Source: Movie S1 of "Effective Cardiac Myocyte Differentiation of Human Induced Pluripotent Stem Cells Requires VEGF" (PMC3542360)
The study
The authors treat hiPSC monolayers on Matrigel with Activin A and BMP-4 for 24 hours, then VEGF for 72 hours, then B27-supplemented medium, and test how this works in two lines of different origin: UCBiPS7 (cord blood cells, lentiviral, transgene integrated) and PCBC16iPS (neonatal dermal fibroblasts, Sendai virus, non-integrated).

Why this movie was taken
It is the earliest of three movies following differentiated UCBiPS7 cultures over about nine days; matching movies exist for PCBC16iPS. It shows a sheet of living cells, probably around days 10 to 12 of differentiation (exact day not stated). Single view, magnification 25x, no scale bar. It appears to be transmitted light; no fluorescent marker is described, so the orange-brown and dark tones are not reporters. The black side bars are only the video border. Frame interval, playback speed and clock are not given.

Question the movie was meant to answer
Does any part of the differentiated cell sheet move at this early stage, and if so where, how much and with what timing?

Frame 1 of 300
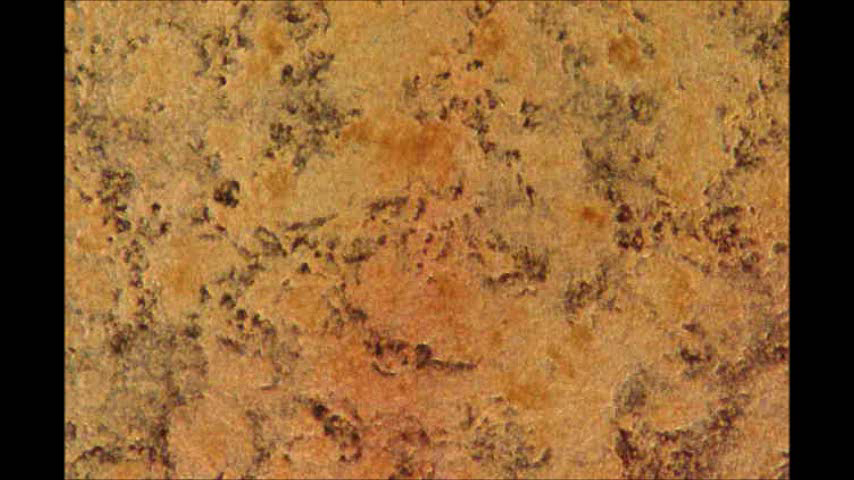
This is a culture of human pluripotent cells that has been pushed toward heart muscle. Activin A and BMP-4 mimic signals that drive early embryonic cells into mesoderm, VEGF then supports cardiovascular progenitors, and the B27 medium sustains those that mature. In similar protocols, new cardiomyocytes assemble sarcomeres and begin firing spontaneously at around this age: membrane depolarisation lets calcium in, the sarcoplasmic reticulum adds more, and calcium binding troponin lets myosin pull on actin. Gap junctions pass the excitation between neighbours, so a coupled patch contracts as a unit and tugs on passive cells around it. The movie tests whether any part of this sheet has reached that stage, and whether its movement is rhythmic and shared.

For now the cells form a continuous, crowded and uneven layer. Smooth expanses with indistinct cell borders are interrupted by more opaque patches, probably where cells have piled up into several layers, and by chains and clumps of dark, granular, rounded material, probably dying or loosely attached cells and debris left by differentiation. Neither texture identifies cardiomyocytes, and fibroblast-like or other mesodermal cells probably share the sheet. One frame cannot reveal contraction, but the dark clumps can serve as natural markers: if muscle beneath or beside them shortens, they should shift and return together.

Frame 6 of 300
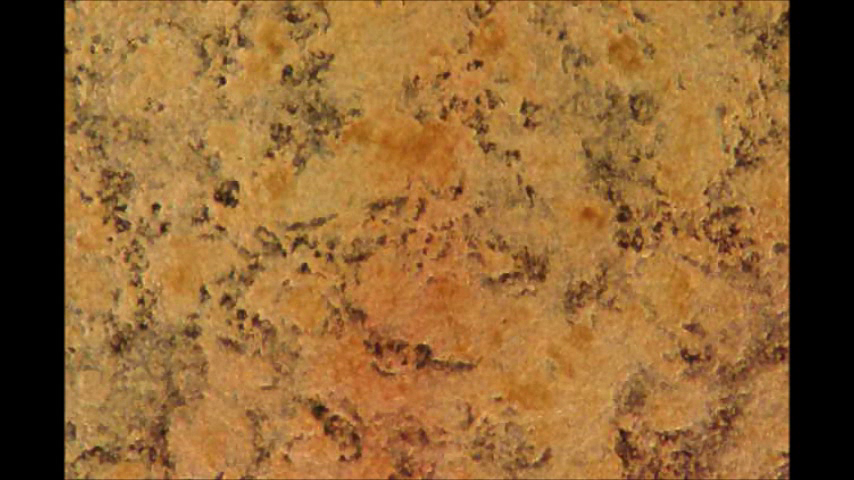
The sheet shows no clear contraction over these few frames. Most dark clumps keep their spacing, including the cluster next to the small dense spot, and nothing is visibly drawn together and released. The central opaque patch is the one possible exception: by frame 6 it may just be starting to shift against its surroundings, but the movement is still too small to tell from the unsteady image at the start of the recording. The slight softening of fine texture occurs across the whole sheet, so it is more likely image compression than cell activity.

This does not show that the cells cannot beat. Young cardiomyocytes often fire slowly, so a beating patch could be resting between action potentials, with calcium pumped back into the sarcoplasmic reticulum and cross-bridges released. Equally, this region may hold little working muscle. With the frame interval unknown, five frames could be shorter than one pause.

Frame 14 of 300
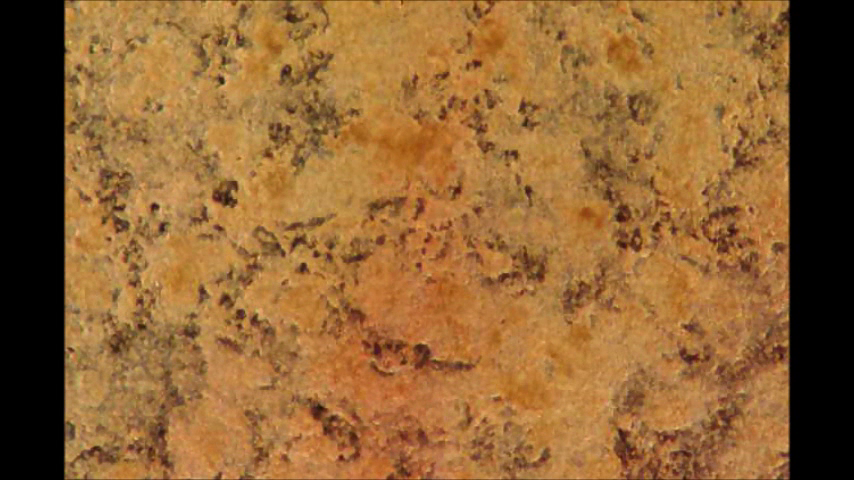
Parts of the sheet are contracting. Tissue in the central opaque patch shifts, is at its furthest near frame 9 and springs back by about frame 12, and the granular cells just beyond the patch follow a few frames later. From about frame 9 a second place, the smooth strip and granular cells beside the paired dark clusters, is pulled inward from opposite sides and is still shortened at frame 14. The shifts are tiny, only one to three per cent of the compact dark cluster's width, which is why the layout looks unchanged to the eye. The whole field also slides slightly as one piece between frames 6 and 11, but that moves every cell equally and is not contraction.

Local pull followed by recoil is what a small group of coupled cardiomyocytes should produce: calcium released onto troponin lets myosin shorten the cells, and their elastic neighbours restore them as calcium is cleared. The paired dark clusters themselves stay put, so the force fades within a short distance. One pull at each site does not yet show a rhythm.

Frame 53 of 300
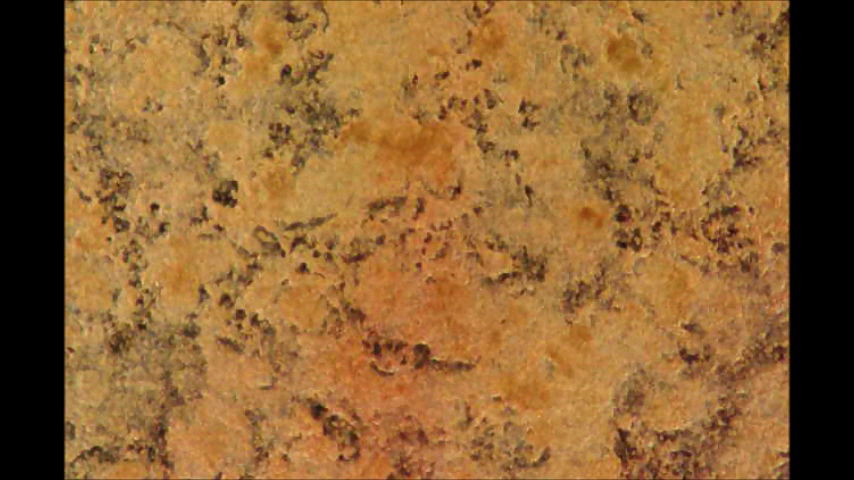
The sheet contracts in turn at several separate places, each shortening for roughly ten frames and then recoiling. The strip beside the paired dark clusters relaxes by about frame 22. Granular cells on the far side of the compact dark cluster then contract near frame 22; the compact cluster and the rounded opaque body beside it follow near frame 31, and the row of dark rounded cells near 35. The body is drawn toward the cluster by about three per cent of the cluster's width. The head of the tailed chain of dark cells and the granular clump near it contract around frame 25, a second rounded opaque body near the branched clumps around 37, and a third, beyond the grey crowded patch, is near its peak at 52 to 53.

Tissue converges on the second and third rounded bodies from several sides, which passive drift or compression would not produce. The sheet therefore already holds working muscle, probably as islands of cardiomyocytes set in tissue that does not contract. The orderly nine-frame delay around the compact cluster suggests that excitation passes through that territory, though one sequence could be coincidence.

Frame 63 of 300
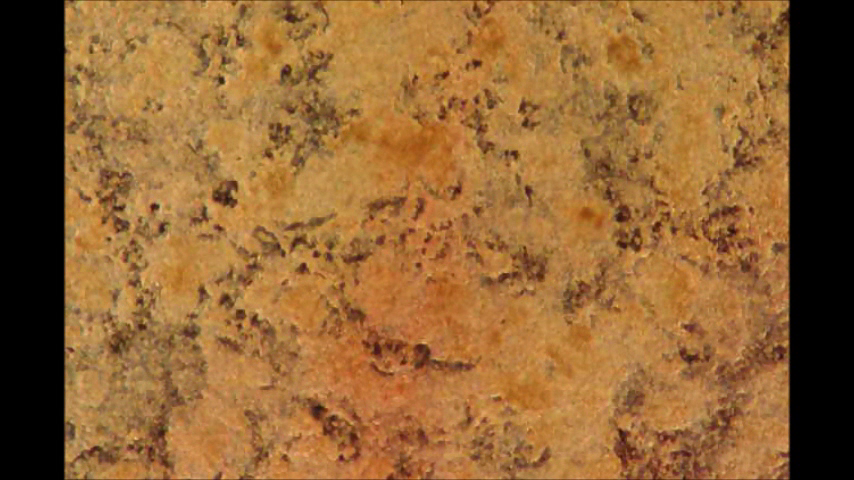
The sheet falls quiet as its last active island relaxes. The rounded opaque body beyond the grey crowded patch, at its peak near frame 52 to 53, springs back by about frame 58, and from then to frame 63 no part of the field measurably shortens. The paired dark clusters, the small dense spot beside them and the granular patches keep their spacing throughout.

This pause is best read as rest between beats, not absence of muscle, because the tissue now lying still includes islands that shortened a few dozen frames earlier. In cardiomyocytes generally, relaxation follows when calcium is pumped back into the sarcoplasmic reticulum and out through the sodium-calcium exchanger; pacemaker currents and spontaneous calcium release then bring the membrane slowly back to threshold. The return of these markers to their starting places also shows that the shortening was elastic and left no lasting strain. Whether the islands will repeat, and at what interval, remains to be seen.

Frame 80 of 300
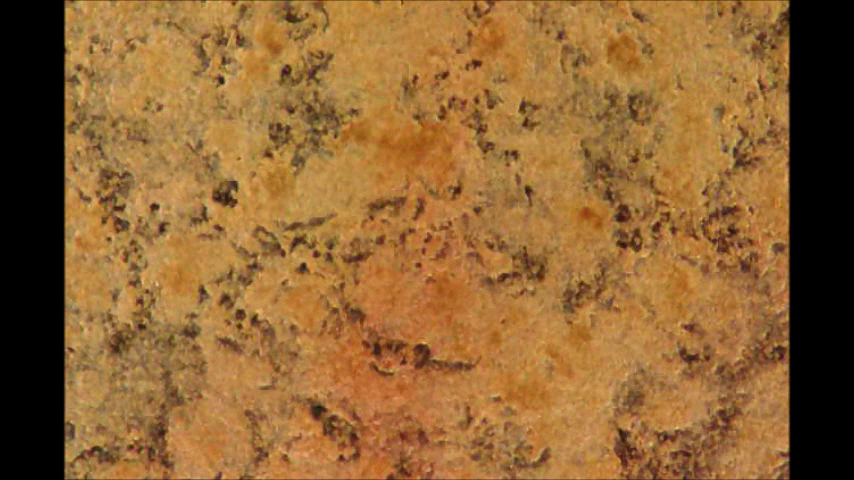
Contraction resumes in two places. The smooth strip and granular cells beside the paired dark clusters are drawn together again from about frame 69 and stay shortened until just past frame 80. This is their second contraction, starting about 60 frames after the first. Smooth tissue on the near side of the central opaque patch also contracts, peaking near frame 77. The rest of the sheet, including the paired clusters and the ring-shaped cluster in the grey crowded patch, does not measurably move.

Repetition at the same place in the same form is what spontaneous beating predicts, and hard to explain by debris or image noise. The strip also holds its shortening for about 13 frames, longer than the eight to ten seen in most other islands. A longer action potential or slower calcium removal in its cells could do this, as could muscle firing slightly out of step within the strip; the movie cannot separate these. The clumps here are firmly attached, since they move with the layer and return with it.

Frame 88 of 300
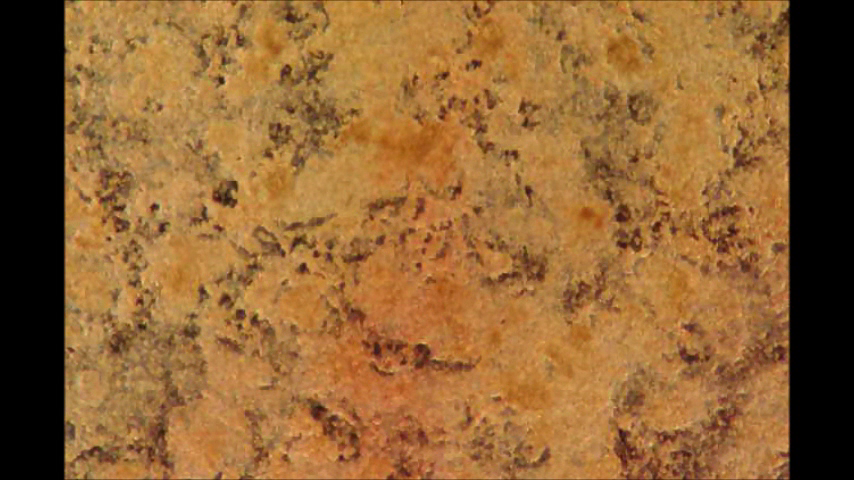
The central opaque patch contracts, reaching its furthest displacement at about frame 87, while the granular cells on the far side of the compact dark cluster beat at almost the same moment. The strip beside the paired dark clusters relaxes soon after frame 80. The patch's movement is only one to two per cent of the compact cluster's width, so its border looks fixed unless followed closely.

The patch shortens about ten frames after the smooth tissue on its near side, so activity seems to cross this territory as a slow wave, probably through gap junctions. The patch moved in the same way near frame 9, which makes its interval nearly 80 frames, against about 65 for the granular cells beyond the compact cluster. Their coincidence now is therefore probably chance, because two sites with different intervals cannot stay in step. In another hiPSC culture, cardiomyocytes gathered into dense aggregates that formed a connected, beating network (PMC8370973), and beating in this thickened patch fits that picture, although opacity alone does not identify muscle.

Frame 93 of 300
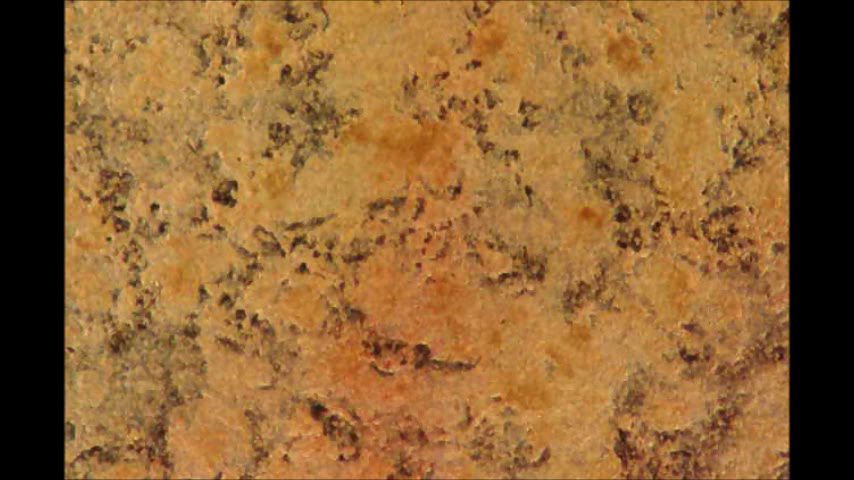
Contraction passes to the compact dark cluster and the rounded opaque body beside it. The granular cells on the far side of the cluster are relaxing by frame 91, just as the cluster and the body start to shift, and by frame 93 the body is close to its furthest displacement. The cells beyond the central opaque patch peak near frame 90, three or four frames after the patch itself, and the lowest part of the tailed-chain territory contracts near 92. The cluster's rounder outline comes with a refresh of the compressed image and is not itself a change in cell shape.

The handover at the compact cluster repeats the earlier sequence with the same delay of about nine frames. A fixed delay over successive beats suggests that one part of this territory drives the other. Excitation probably crosses a poorly coupled stretch, by way of few gap junctions or intervening non-muscle cells; a mechanical tug that triggers the second group is possible too. The smooth expanse next to the body does not shorten measurably.

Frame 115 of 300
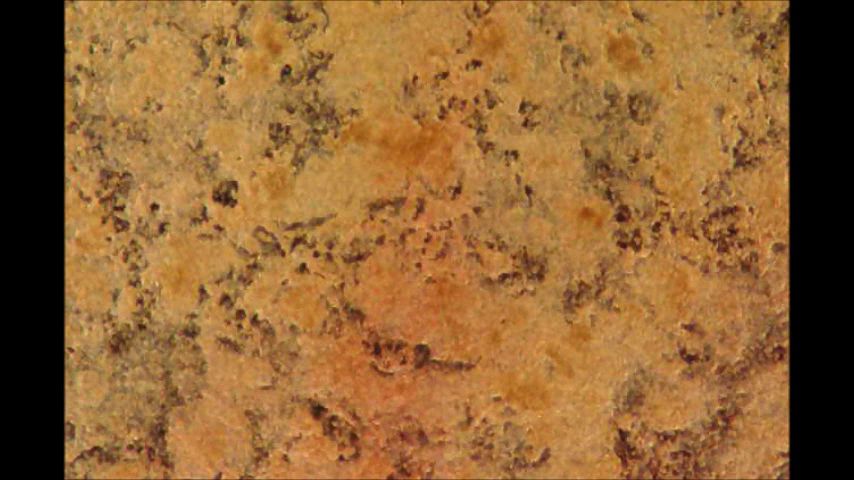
Several islands beat within a few frames of one another and then relax. The rounded body beside the compact dark cluster peaks near frame 96 and the row of dark rounded cells near 99, the head of the tailed chain near 96 to 97, and the second rounded body, near the branched clumps, near 100. After a pause, the rounded body beyond the grey crowded patch begins to shorten and is close to its peak at frame 115.

Second beats now give intervals: about 65 frames around the compact cluster, 72 at the tailed chain, 63 near the branched clumps. Each is regular in form but slightly different in rate, as expected if every island carries its own pacemaker. If the frames run at ordinary video rate, which is not stated, these are beats every two to two and a half seconds. In other work, young cardiomyocytes fire spontaneously because their weak inward-rectifier potassium current lets pacemaker currents and calcium release bring them to threshold. Islands well joined by gap junctions should settle on one rhythm, so the difference suggests poor electrical contact between them.

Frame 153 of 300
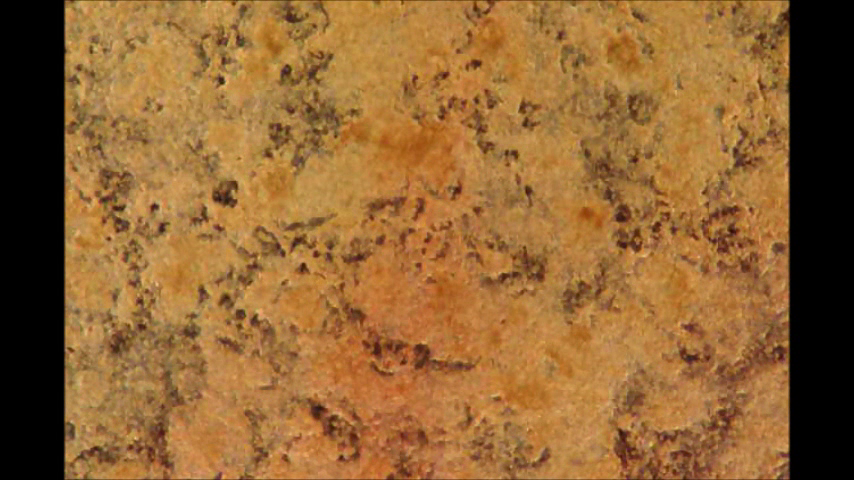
The islands keep beating in sequence, each in its own territory. The rounded body beyond the grey crowded patch peaks near frame 118 and relaxes by 124; the strip beside the paired dark clusters is shortened from about 130 to 143; and the granular cells on the far side of the compact dark cluster contract near 151, just as smooth tissue near the central opaque patch starts again. The paired clusters and the ring-shaped cluster in the grey patch do not measurably move.

The strip has now contracted three times at intervals of about 60 frames, and the body beyond the grey patch twice, 66 frames apart. The two lie close together, yet one does not trigger the other. The still, crowded tissue between them probably contains non-muscle cells or weakly coupled muscle that conducts too poorly to join them. Mechanical isolation is also clear, since each pull dies out short of its neighbours, as expected for small islands held to Matrigel on a stiff dish.

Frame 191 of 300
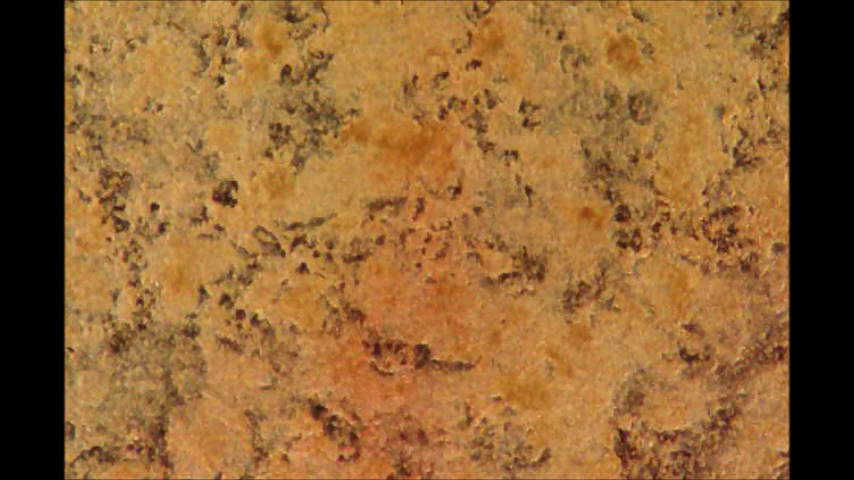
Nearly every island beats during this stretch. Smooth tissue near the central opaque patch contracts at about frame 157, the patch itself near 167 and the cells beyond it near 170, repeating the delays of its previous beat. The rounded body beside the compact dark cluster peaks near 160, again about nine frames after the granular cells beyond the cluster. The second rounded body, near the branched clumps, peaks near 163, the tailed chain near 168, and the body beyond the grey crowded patch near 183. The strip beside the paired dark clusters is starting again at 191.

Two kinds of timing now stand apart. Within a territory the order and delays repeat from beat to beat, so its parts are probably coupled. Between territories they slip: the body near the branched clumps trailed the one beside the compact cluster by about five frames in its first beat but by only two or three now. Electrically joined muscle would not drift like this, so these two are probably independent pacemakers. Cardiac differentiation has evidently advanced far enough for contraction in scattered places, despite the line's integrated reprogramming genes.

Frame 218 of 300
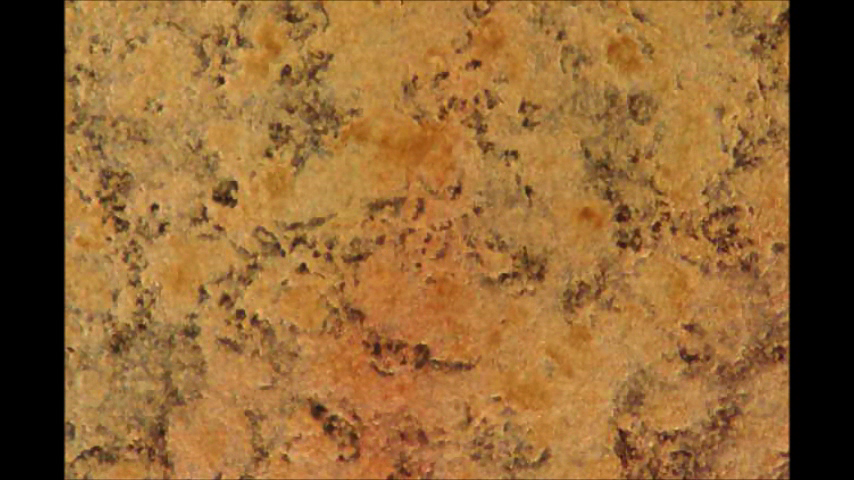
The strip beside the paired dark clusters contracts again, shortened from about frame 190 to 203, and the sheet then rests until the granular cells on the far side of the compact dark cluster beat near frame 217. By 218 the second rounded body, near the branched clumps, is also shortening. The paired dark clusters and the ring-shaped cluster keep their places, since they lie outside the contracting tissue.

Most contractions last about eight to ten frames at half their height and the strip's about 13, rising and recoiling over several frames. At ordinary video rate, which is not stated, that is about 0.3 to 0.4 seconds. In other work, hiPSC-derived cardiomyocytes lack a regular T-tubule network, so calcium is released unevenly and whole-cell calcium rises and falls more slowly than in adult cells (PMC5808345). The rounded shape of these contractions would fit such immature cells, though stiffness of the surrounding layer also shapes the recoil, and no calcium signal is recorded here.

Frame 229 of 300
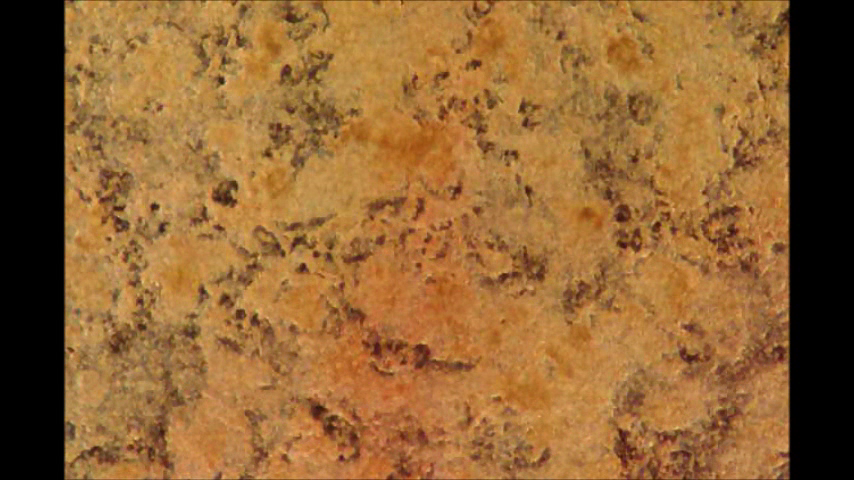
The second rounded body, near the branched clumps, now beats ahead of the one beside the compact dark cluster. It peaks near frame 222, and the compact-cluster body near 226, reversing their earlier order. The row of dark rounded cells follows near 229 to 230, and the compact cluster itself again moves with the body beside it. Because one island has overtaken the other, neither is likely to be driving it.

Inside the compact-cluster territory, activity still takes about nine frames to cross roughly a quarter of the field's width. In other work, paced control hiPSC-cardiomyocyte monolayers conducted at about 9 to 11 centimetres per second (PMC7844414). Even if this field were a few millimetres wide and filmed at ordinary video rate, neither of which is stated, the delay here would mean only millimetres per second. Sparse gap junctions or intervening non-muscle cells could slow it; myofibroblasts coupled to rat cardiomyocytes do slow conduction, though by much less (PMC10920281). Alternatively, one group triggers the next after a pause at their border.

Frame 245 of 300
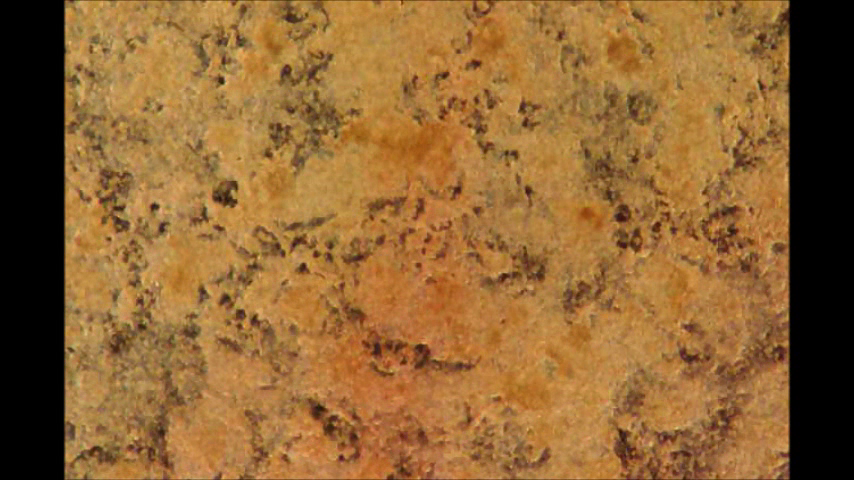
The compact-cluster territory relaxes while beating moves to other islands. The row of dark rounded cells, at its peak near frame 229 to 230, recoils by about 234. The lower part of the tailed-chain territory then contracts near 235 and the head of the chain near 240, and smooth tissue near the central opaque patch peaks around 237. By frame 245 the patch itself and the rounded body beyond the grey crowded patch are both shortening. The densely granular patch stays still.

The tailed chain has now beaten four times at about 72-frame intervals, slower than the compact-cluster territory at 65, and faster than the central patch at nearly 80. In other work, cooling slows spontaneous beating, because pacemaker currents, calcium cycling and cross-bridge turnover depend on temperature. If this dish was filmed outside an incubator, which is not stated, all these rates could be lower than at 37 °C. Temperature would affect every island alike, however, so it cannot explain why they differ; that points to differences in cell type, maturity, island size or load from non-muscle neighbours.

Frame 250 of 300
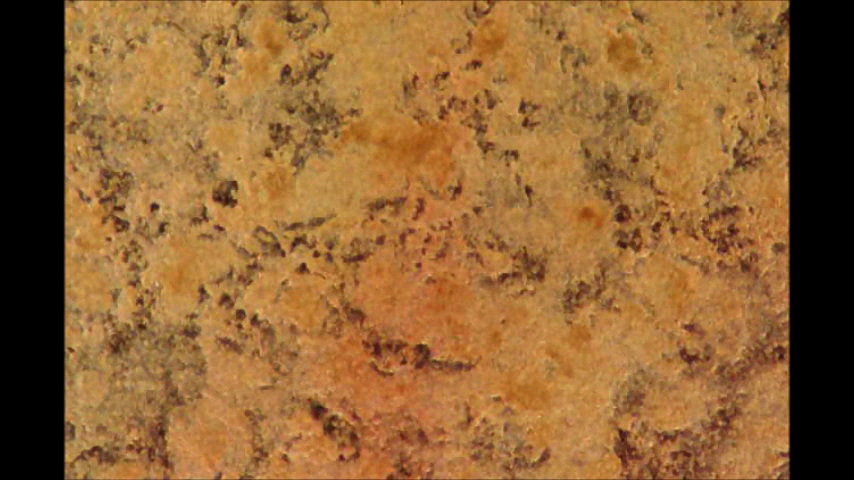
Two islands contract together. The central opaque patch reaches its furthest displacement near frame 246 to 247 and the cells beyond it near 249, while the rounded body beyond the grey crowded patch peaks near 249. The compact-cluster territory is between beats, so the row of dark rounded cells and the looped and thin elongated cells keep their spacing; the densely granular patch also stays still.

This is probably coincidence and not coupling. In the previous round the patch led that rounded body by about 16 frames, and in the round before by about 30; its interval is nearly 80 frames against about 66. The lead shrinks with each round because the faster island catches up. The dark rounded cells were carried along during their territory's last beat and are at rest now, so at least some of the granular cells are attached firmly enough to report strain. Their movement does not show whether they are muscle themselves, passive riders or dying cells, and none shows clear blebbing.

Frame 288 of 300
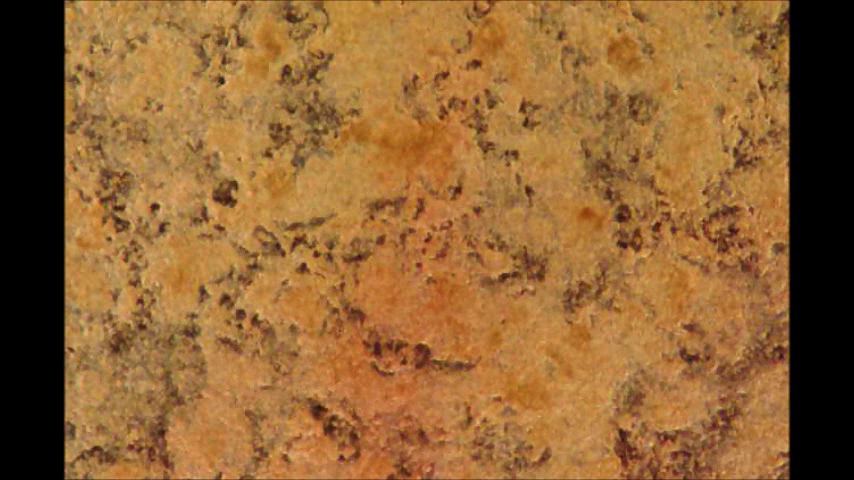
The islands beat once more in their separate rhythms. The rounded body beyond the grey crowded patch relaxes by about frame 255, and the strip beside the paired dark clusters is shortened from about 253 to 264. After a pause, the granular cells on the far side of the compact dark cluster contract near 282, at almost the same time as the second rounded body, near the branched clumps, at about 284. By 288 the compact cluster and the body beside it are shortening. The paired clusters, ring-shaped cluster and small dense spot do not measurably move.

The body near the branched clumps, which trailed the compact-cluster body by about five frames in its first beat, now leads it by several, so the slip between them has continued in one direction throughout. The strip has beaten five times at intervals of about 60 to 63 frames. The movie thus reports both where muscle works and how poorly its islands are joined. Imaging calcium, then staining troponin and connexin 43, could show whether the still gaps lack muscle or merely lack junctions.

